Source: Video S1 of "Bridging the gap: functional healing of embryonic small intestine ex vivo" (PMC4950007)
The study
The authors cut the forming jejunum (proximal small bowel) of wild-type CD1 mouse embryos at embryonic day 14 into 2–3 mm tubes. They place pairs end to end, a small gap apart, on semipermeable supports in serum-free medium, and test whether the two pieces can heal into one working organ. A nylon suture threaded through both lumens keeps each pair in line.

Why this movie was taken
It is part of the functional tests of paired explants on day 3 of culture. The view is a single panel of unstained living tissue in transmitted light, with no fluorescent marker. The blue line running lengthwise is the suture. Medium for this explant is not stated (basal, or with R-spondin 1). No clock or scale bar is printed, and the frame interval is not given.

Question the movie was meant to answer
Does the explant pair move spontaneously, and if so, how does movement on one side relate to movement on the other?

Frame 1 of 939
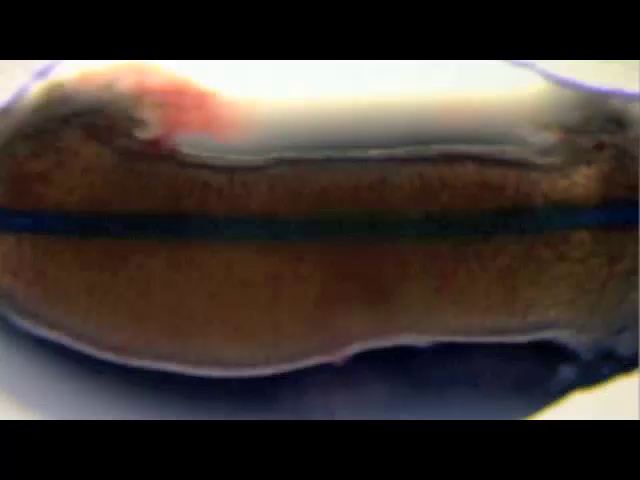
The system is embryonic mouse jejunum: two cut tubes, each with an inner epithelium surrounded by mesenchyme in which smooth muscle and enteric neurons are still maturing. At embryonic day 14 the circular muscle is already differentiated, whereas the longitudinal muscle of this region appears only around day 15.5 (PMC11458798) and pacemaker interstitial cells of Cajal mature later. In other fetal mouse gut, contractions are purely myogenic at first, and nerves shape them only from about day 18.5 (PMC11363105): calcium waves pass between coupled muscle cells and narrow the tube in travelling rings. After three days in culture the tissue is nominally near day 17, though it may lag. The test is whether each side contracts by itself, and whether a contraction crosses the join, which would require muscle coupling, neural connection or simple mechanical pull.

Here the wall encloses the suture as a dense, apparently continuous body, with a smooth outer rim along most of its length. The tube is broader on one side and steps narrower near the middle of its lower wall; this could be the join, a fixed difference in calibre or a contraction already under way. The pale, ragged tissue at the narrower side's outer end is another candidate, because in a companion recording from this study the join looks like such a cuff. The seam therefore cannot be placed with confidence, and one frame says nothing yet about contraction.

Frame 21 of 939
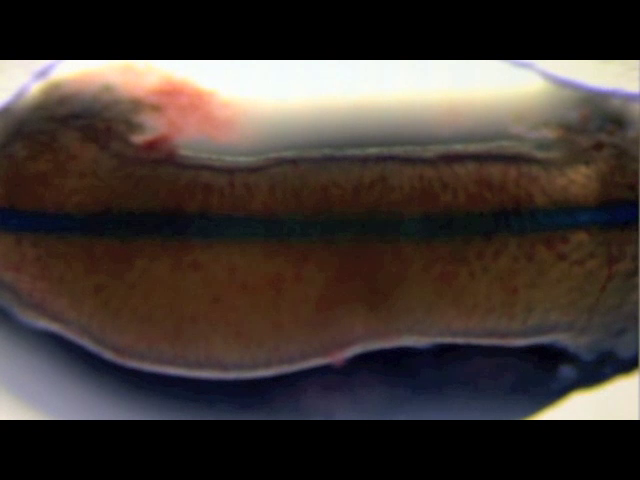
The broader side is probably contracting near its outer end, while the narrower side is if anything letting go. On the broader side the lower wall draws inward, its smooth convex curve flattening into a shallow dip over successive frames, and the reddish tissue attached to the opposite wall shifts a little toward the same end. A change at both margins fits circular muscle tightening locally, with some lengthwise pull.

At the narrower side's outer end the lower wall moves slightly outward, by less than about 2% of the tube's width. This would fit muscle relaxing after a contraction that began before the recording, although the blur of the first frame makes the start of this change uncertain.

The step near mid-length keeps its position and shape, which favours the join or a fixed difference in calibre over a contraction in progress. No narrowing reaches it, so nothing yet bears on coupling between the sides.

Fine striations perpendicular to the upper wall are clearer only because the video sharpens after its first frame; they may be forming villi or folds, since mouse villi emerge from about day 14.5–15.

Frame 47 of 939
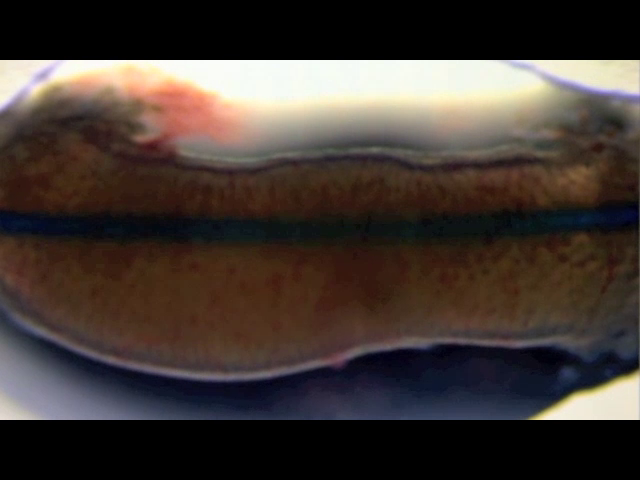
The broader side's outer end now relaxes, and a local contraction probably begins on the narrower side. The lower wall near the outer end, dipped at the start, fills out and is smoothly convex again by about two-thirds of the way through. This recovery makes the earlier dip more convincing as a brief muscle contraction, with the wall springing back as tension falls and luminal contents refill it.

As that wall recovers, the upper wall of the narrower side, just beyond mid-length, sinks into a shallow trough that deepens gradually and persists. The lower wall opposite barely moves, so this is not yet a complete ring; circular muscle may be tightening unevenly, or lengthwise pull may be buckling the wall.

Both sides now move, in overlapping sequence, but no narrowing travels between them. One such pairing could be chance, mechanical pull or displaced fluid, so it does not establish muscle or nerve coupling.

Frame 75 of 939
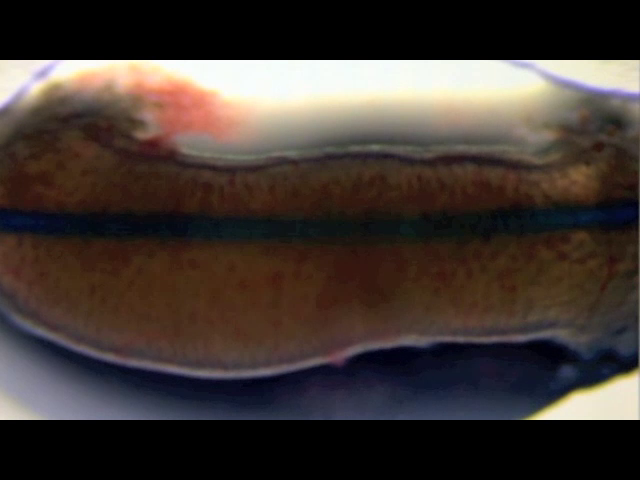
The narrower side now carries a travelling contraction outward, away from the middle of the pair. The trough in its upper wall does not stay where it formed: it shifts steadily toward the outer end, and the wall behind it rises again into a gentle convexity. By the end, the dip is sharpest close to the outer attachment, where the lower wall also draws in slightly, so circular muscle probably tightens around much of the tube there.

Tightening ahead with relaxation behind fits a wave of muscle excitation better than the fixed buckling I considered earlier. In other fetal mouse gut, such waves spread as calcium entry through L-type channels in electrically coupled muscle cells; that is probably the case here, though nothing in this movie reports calcium.

The broader side shows little matching movement, and its lower wall stays smoothly convex. The wave thus shows conduction within the narrower side; it does not show that excitation crossed the join.

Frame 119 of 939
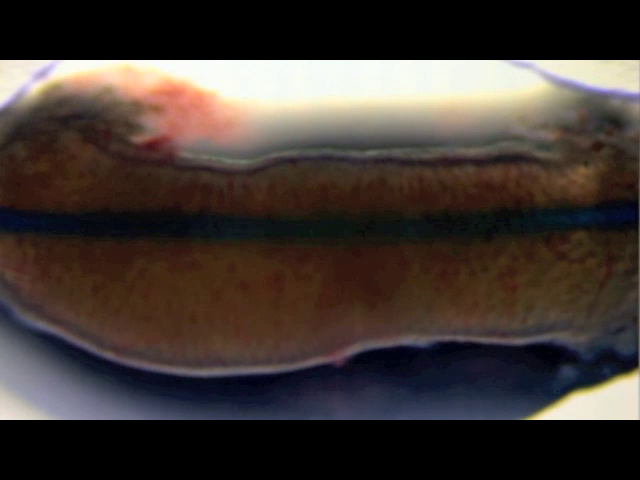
The broader side begins a second contraction as the narrower side's wave ends, and it shows first along the belly, not at the outer end. A shallow indentation forms in the belly's lower wall by about midway, a second follows nearer the middle, and the outer end is the last to draw inward and is still tightening at the close. The trough in the upper wall sharpens at the same time, so circular muscle is probably active on both margins. Each belly indentation is only about 2% of the tube's width. Activity appearing on either side of a first site would fit one pacing region; in other embryonic mouse midgut, calcium waves start at random points and send a wave each way (PMC11458798).

On the narrower side, the outer dip fills and that wall rises into a dome. The shallow trough behind it shifts toward the middle and flattens, leaving the upper contour nearly level. My earlier single-wave account was too simple, because this trough moves opposite to the outward wave.

The step and nearby lower wall draw in by only about 1%, so no definite contraction crosses the middle. Two pacing sites would suffice; displaced lumen fluid or pull through the wall could also link the sides.

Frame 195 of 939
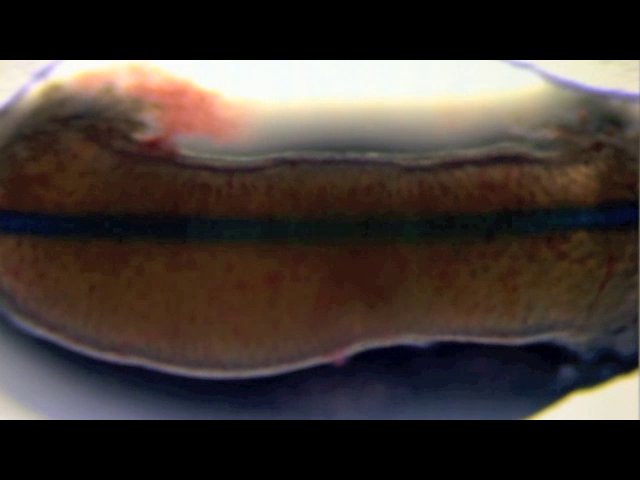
The broader side finishes its second contraction early in the interval and then relaxes, while the narrower side contracts again, so the two sides mostly alternate. The broader side's outer lower wall is most indented about 12 frames in, then fills out, and the steep edge of its upper trough softens, as expected when muscle tension falls.

On the narrower side, a notch forms early in the upper wall just beyond mid-length, about where the earlier trough arose. It stays near that site, but from it the wall farther out sinks in sequence and a dip reaches the attachment near midway, where the lower wall also draws in. Both margins closing there makes a contracting ring likely, and the outward order again fits muscle-to-muscle conduction. That outer wall then lifts again as the notch renews itself and widens toward the middle late on.

Recurrence at this site makes a local pacing region more plausible, although a weak spot that buckles would also fold repeatedly.

At the end the broader side's belly flattens slightly, possibly the first sign of its next contraction. Alternation could reflect lumen fluid or pull passing between the sides, or two independent rhythms; no clear contraction crosses the middle.

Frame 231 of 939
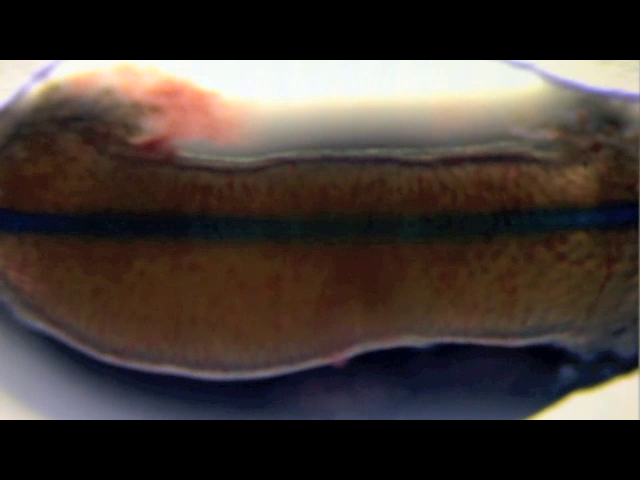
The broader side begins a third tightening episode while the narrower side finishes relaxing, so the alternation continues. A slight flattening along the belly's lower wall fades first; then the upper trough regains a steeper edge facing the middle, and late in the interval the lower wall draws inward at the outer end, flattening its outermost curve. The rest of the belly stays full, so circular muscle is probably shortening locally rather than the whole tube narrowing. A slight shift of that end could contribute.

On the narrower side, the notch in the upper wall just beyond mid-length is deepest a few frames in and then becomes shallower, consistent with falling muscle tension.

Recurrence near the same outer end strengthens the case for a spontaneously active region there, probably myogenic, although nerve input is untested here. The belly again moves before the outer end, as in the previous contraction, but too weakly to show that one drives the other.

No narrowing visibly passes the step. Repeated alternation makes mere coincidence somewhat less likely, but two unsynchronised rhythms, or lumen fluid pushed between the sides, could still produce it without excitation crossing the join.

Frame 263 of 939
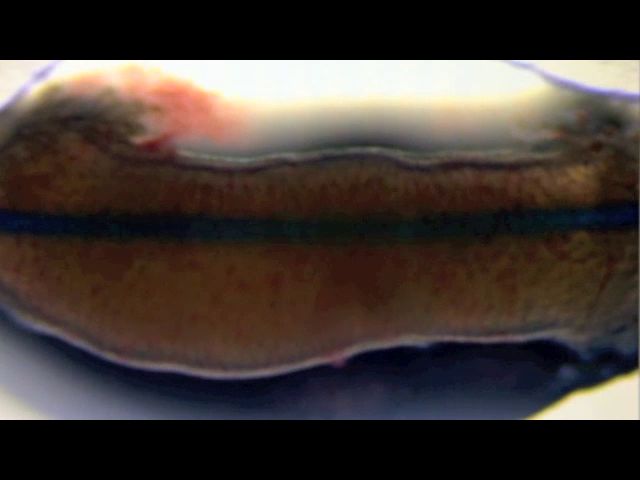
The two sides now tighten together, so the strict alternation in my earlier notes was too simple. The broader side reaches the peak of its third contraction: its outer lower wall, previously only flattened, becomes a clear concavity, while the belly carries only a shallow second indentation. Before that muscle relaxes, the narrower side contracts again. The notch just beyond mid-length deepens in place from about midway, and the upper wall outward of it sinks.

Between these regions, the upper wall near mid-length rises into a distinct bulge. Lumen contents squeezed from both sides probably distend relaxed wall there, although shortening of the tube could also make it buckle outward.

A further notch at the same site favours a locally excitable patch of circular muscle or a mechanically weak spot over a travelling wave. The overlap fits two independent rhythms drifting in phase, but stretch from displaced fluid could also trigger one side after the other. The lower step hardly moves, and no contraction visibly crosses it.

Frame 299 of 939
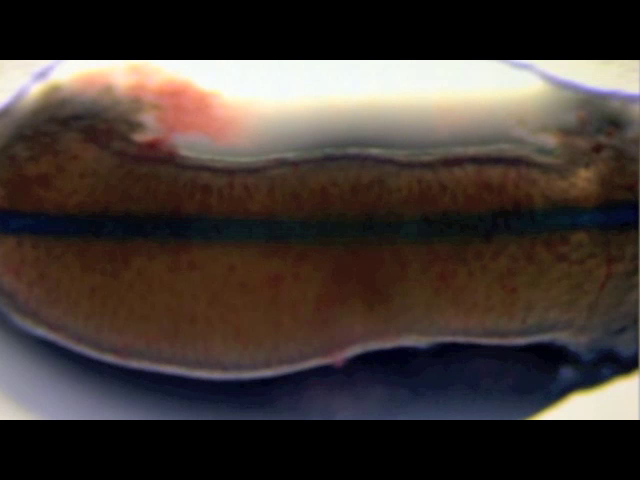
The broader side relaxes while the narrower side completes a contraction that spreads in two directions from near the notch. On the broader side, the outer lower wall loses its concavity and is smoothly convex by the end, as expected when circular muscle tension falls and contents refill that end. Its upper trough persists, so either some tone remains there or this is partly the resting shape.

On the narrower side, the upper and lower walls near the outer end are drawn in together a few frames into the interval, so circular muscle probably closes as a ring there. The upper wall then rises into a broad dome while the dip passes outward and ends against the attachment, repeating the earlier outward waves. Over the same frames the notch drifts slightly toward the middle before becoming shallower, and the mid-length bulge shifts the same way and subsides. Weak conduction toward the middle is possible, but a refilling outer segment pushing the fold along would look similar.

The step hardly moves. The narrower side peaks about 20 frames after the broader side, closer together than before; shared excitation, lumen pressure or coincident rhythms could all produce that.

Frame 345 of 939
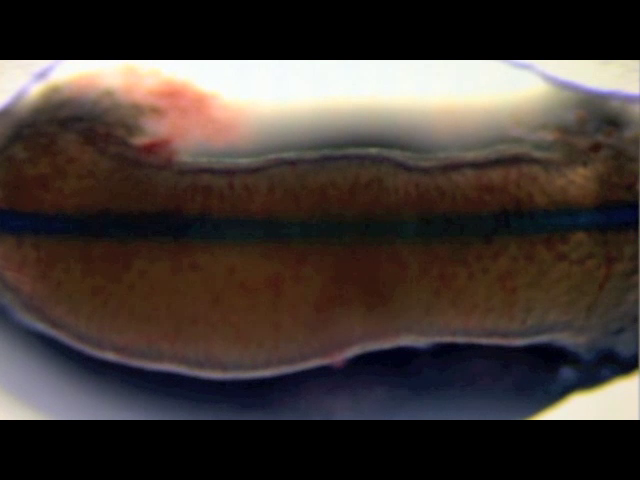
The broader side starts its next contraction on the belly, and the narrower side follows. About two-thirds of the way through, the belly's lower wall carries a distinct shallow indentation, roughly 2% of the tube's width. It then eases while the outer lower wall begins to flatten and a dark arched contour emerges at the opposite outer margin, fitting tightening with some pull on that end. No notch visibly passes along the wall between the two places, so this could be conduction with little visible deformation or a delayed second site. Belly before outer end is the order I saw more weakly in earlier contractions.

On the narrower side, the upper wall holds its shallow fold at first, then sinks from just after midway into a broad notch at nearly the same site. The wall farther out stays domed, so this is local so far: circular-muscle contraction, or buckling at a weak spot.

The mid-length wall between them bulges again, probably as displaced contents distend it. The lower step does not move appreciably. Closer timing of the two sides could mean coupling, but no contraction crosses the middle here, and shared pressure or pull would also suffice.

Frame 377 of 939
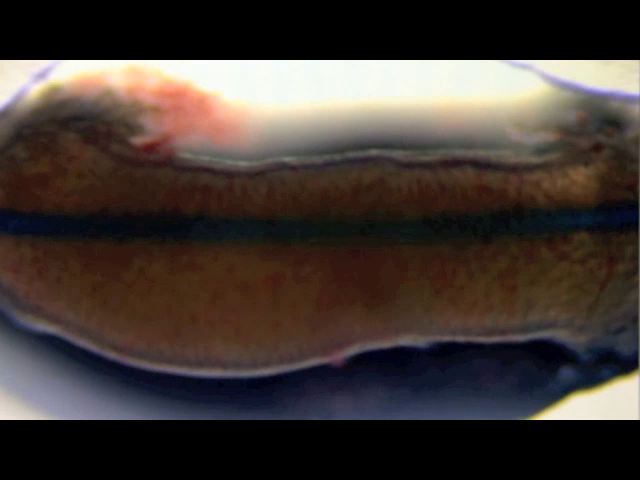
Both sides contract almost together. On the broader side, the outer lower wall passes from flattened to clearly concave by about midway and stays so. The tissue on the opposite margin shifts slightly toward that end, suggesting some lengthwise pull as well as circular muscle tightening. In the upper wall, the lowest point shifts progressively toward the middle and is still advancing at the end, so tightening on this side may be spreading inward as well as holding its outer end.

On the narrower side, the contraction clearly travels outward. The notch is deepest within a few frames, then the wall beyond it sinks in sequence and the dip lies near the attachment by the end, while the wall behind it rises almost level. The lower wall there draws in as well, so a ring is probably closing. This smooth progression favours conduction through coupled circular muscle, and my earlier reading of this contraction as purely local was too simple.

The broader side's outer end peaks only about 10 frames before the narrower side's, much closer than in the first contractions. The mid-length bulge subsides as both ends tighten. Common excitation is possible, but two rhythms drifting into step would look the same.

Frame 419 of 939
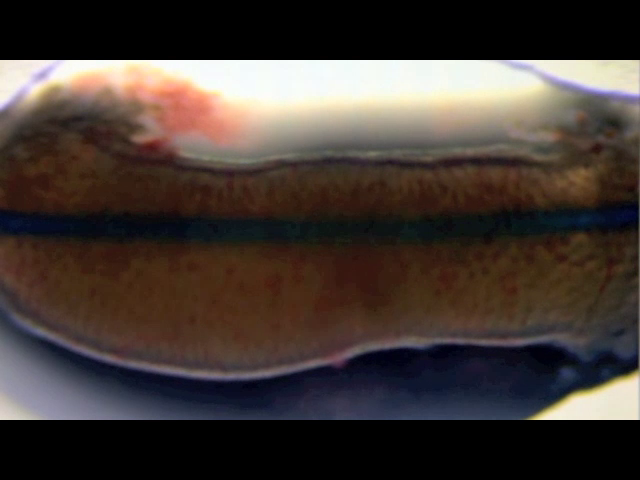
Both outer ends relax while a shallow trough passes the middle along the upper wall. On the broader side, the outer lower wall gradually loses its concavity and is smoothly convex by the end, and the inner edge of its upper trough eases. This fits falling circular-muscle tension with contents refilling that end.

The wall just on the broader side of the middle sinks first, replacing the last of the bulge. The sag then appears at mid-length and just beyond it on the narrower side about 20 frames later. It is slight, some 2% of the tube's width, and moves far more than the tissue beneath it slides. It could be weak excitation conducted from the broader to the narrower side, or the wall settling as lumen pressure equalises; the lower wall draws in by less than 1%, so a ring is not shown.

Farther out on the narrower side, the dip beside the attachment fills, as expected at the end of its outward wave. The broader side's contraction was thus accompanied by one on the narrower side and did not occur alone. If the step marks the join, this is the first hint of something crossing it, but the seam's place is still uncertain.

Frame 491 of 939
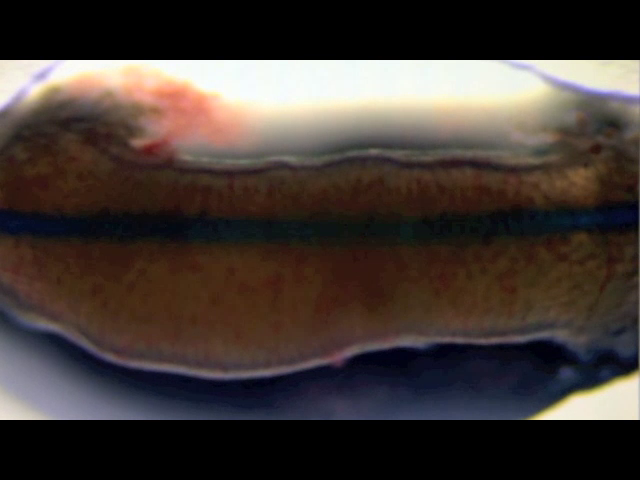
Both sides contract in near-parallel, each starting close to the middle and ending at its outer end. On the broader side, the lower wall indents along the belly by nearly 4% of the tube's width, more than in earlier contractions. As this refills, the outer end becomes deeply concave. Belly then outer end repeats the earlier order and fits conduction through coupled circular muscle, although no notch visibly passes the stretch between them, so a second site responding after a delay would look the same.

On the narrower side, the recurrent notch begins to deepen a few frames before the belly indents, eases, and a dip then forms nearer the outer attachment with the lower wall drawn in too. The two outer ends tighten at almost the same time.

Late in the interval, a small fold in the upper wall appears nearer the middle than the broader side's usual trough. Excitation may be spreading both ways from the belly, as calcium waves do from their origin in other embryonic mouse gut (PMC11458798), although buckling beside the mid-length bulge could also create the fold.

The nearly equal starts would fit a shared trigger, displaced fluid or two rhythms briefly in step.

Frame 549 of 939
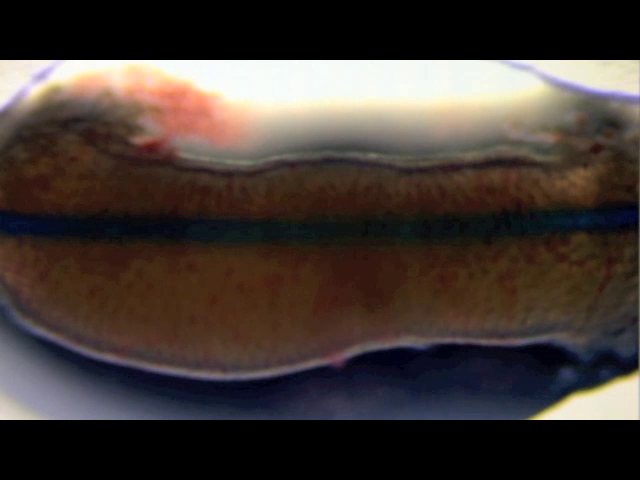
A shallow contraction crosses the middle from the broader to the narrower side as both outer ends relax. The small fold in the broader side's upper wall deepens, then its trough moves steadily past mid-length and merges with the narrower side's recurrent notch, which deepens to the end. The wall behind it rises again. The trough advances at about the pace of contractions within the narrower side, while the tissue itself barely slides, so it is not simply a fold being dragged along. Weak muscle-to-muscle conduction is the most direct reading, and it strengthens my suggestion of spread both ways from the belly.

The evidence has limits: the trough is only about 2–3% of the tube's width, and the lower wall at the step draws in by about 1%, earlier than the trough arrives beyond it. Fluid displaced along the lumen could shape the upper wall similarly. If the step is the join, excitation may have crossed it; if the join lies at the narrower side's ragged outer end, this is conduction within one piece.

The broader side's outer concavity refills to a smooth convex curve, and on the narrower side the dip beside the attachment fills as a dome moves outward.

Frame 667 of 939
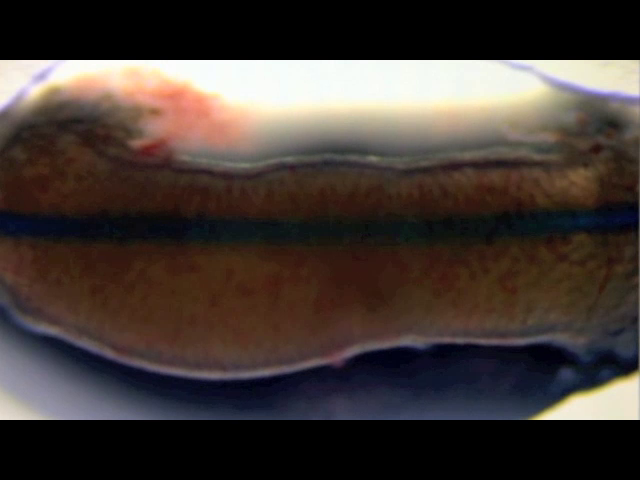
Two contractions approach each other and meet just beyond mid-length. The broader side starts first: its lower wall indents along the belly about a third of the way through, then nearer the middle, and the upper wall opposite folds inward. The inward-moving activity continues past mid-length, where the upper wall sinks in turn and the lower wall at the step draws in slightly, by about 1.5% of the tube's width. The broader side's outer end also becomes concave, some 50 frames after the belly. Spread in both directions from a belly pacing region is now well supported.

On the narrower side, a dip forms near the outer attachment about 20 frames after the belly begins to indent. It then runs toward the middle, opposite to this side's earlier waves, and both troughs end in the recurrent notch late in the interval. In chick embryonic gut, opposing contraction waves cancel where they meet (PMC5319669); the notch here, which then persists without continuing either way, would fit that.

Some activity therefore does pass the step from the broader side. Conduction through coupled muscle is plausible, though displaced contents and buckling beside the mid-length bulge could contribute, and the seam is not certain.

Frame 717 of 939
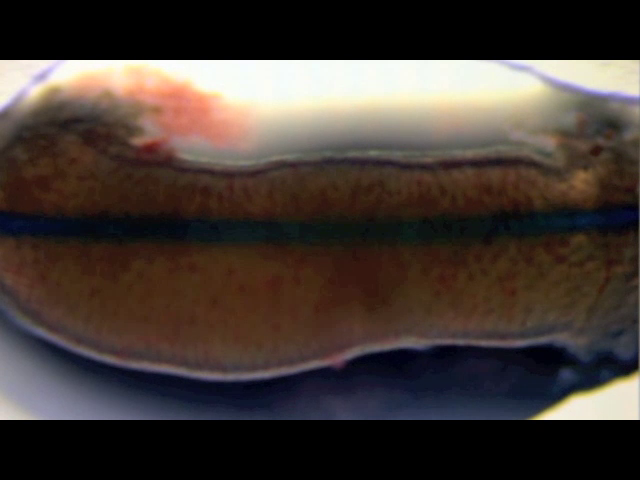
Both sides relax after their fronts met, and the next narrower-side activity appears at its far end. The recurrent notch just beyond mid-length becomes shallower almost in place during the first half, leaving that wall nearly level, as expected when muscle tension falls. From about midway, the wall beside the outer attachment turns down, and this dip deepens to the end. It is not the outward continuation of the notch: no trough crosses the wall between the two sites, and the preceding contraction on this side ran the other way, toward the middle. More probably a separate site near the attachment is being excited, although pull on the attached end could look the same. The opposite lower wall barely moves, so a closed ring is not yet shown.

On the broader side, the outer lower wall loses its remaining concavity and ends smoothly convex as contents refill that end. Its upper trough persists with a gentler inner edge, suggesting resting shape or standing tone.

Little is contracting near the middle, so nothing crosses the step. The starting point on the narrower side therefore seems able to change from near the middle to near the outer end, which a single fixed pacing region would not explain.

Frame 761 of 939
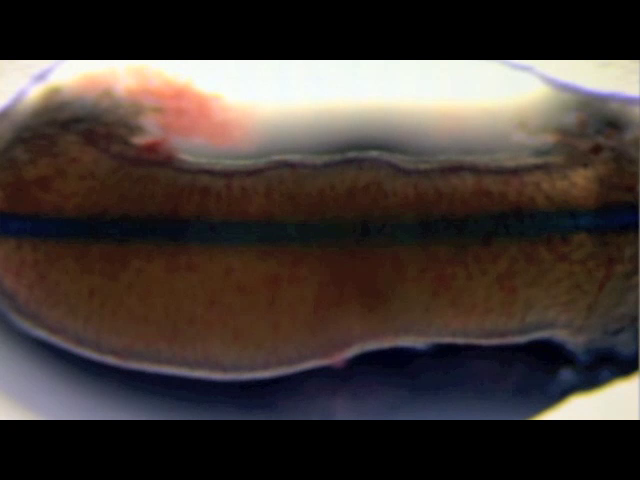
The narrower side tightens along more of its length, with the notch and the outer wall contracting together. The recurrent notch just beyond mid-length re-forms early and deepens to the end, drifting slightly toward the middle. Meanwhile, the dome outside it sinks steadily until that wall is low and nearly level out to the attachment, and the lower wall there draws in as well. Circular muscle in both places is probably active at once, with a ring closing near the outer end, though lengthwise shortening could also lower the upper wall. The dip beside the attachment had begun before this, so excitation may have entered from the outer end.

Between the sides, the upper wall rises into a bulge again, probably distended by displaced contents. Late on, a small fold appears between this bulge and the broader side's usual trough, and the lower wall beside the step starts to draw in slightly. The broader side's outer lower wall looks at most slightly flatter, so it has not clearly begun to contract.

The fold could be early excitation spreading or buckling beside the bulge. The narrower side is now clearly ahead of the broader side, and no contraction has yet crossed the middle.

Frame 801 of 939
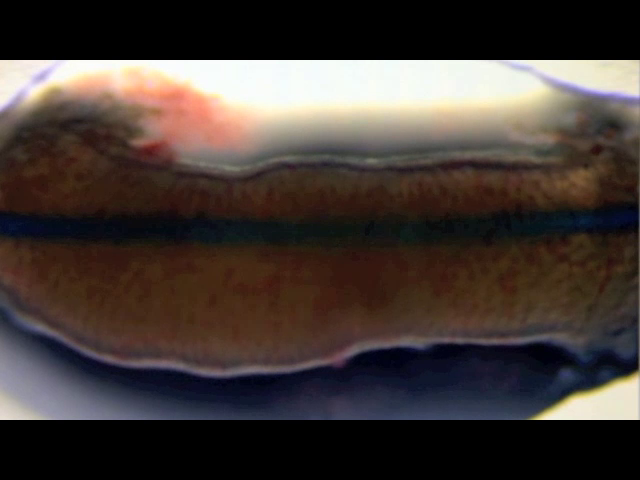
The narrower side's contraction moves toward the middle, and the broader side starts as it arrives. On the narrower side, the trough leaves the recurrent notch site and shifts steadily inward to the place where the upper wall had bulged, while the wall behind it rises. The lower wall beside the step draws in too, by about 2% of the tube's width, so circular muscle probably closes around much of the tube there. This is the opposite direction to the earlier crossing, when activity passed from broader to narrower.

On the broader side, the lower wall is smoothly convex at first, then indents along the belly about midway and nearer the middle soon after, while the upper trough deepens with a steeper inner edge. Tightening on both margins makes circular-muscle contraction more convincing than a one-sided buckle, and the outer wall has begun to draw in by the end.

The order narrower side, middle, broader side would fit excitation conducted across the middle. It is not proven: the small fold beside the bulge peaks early and fades, so no single trough passes without a break, and stretch from displaced contents could also start the broader side. The seam's position remains uncertain.

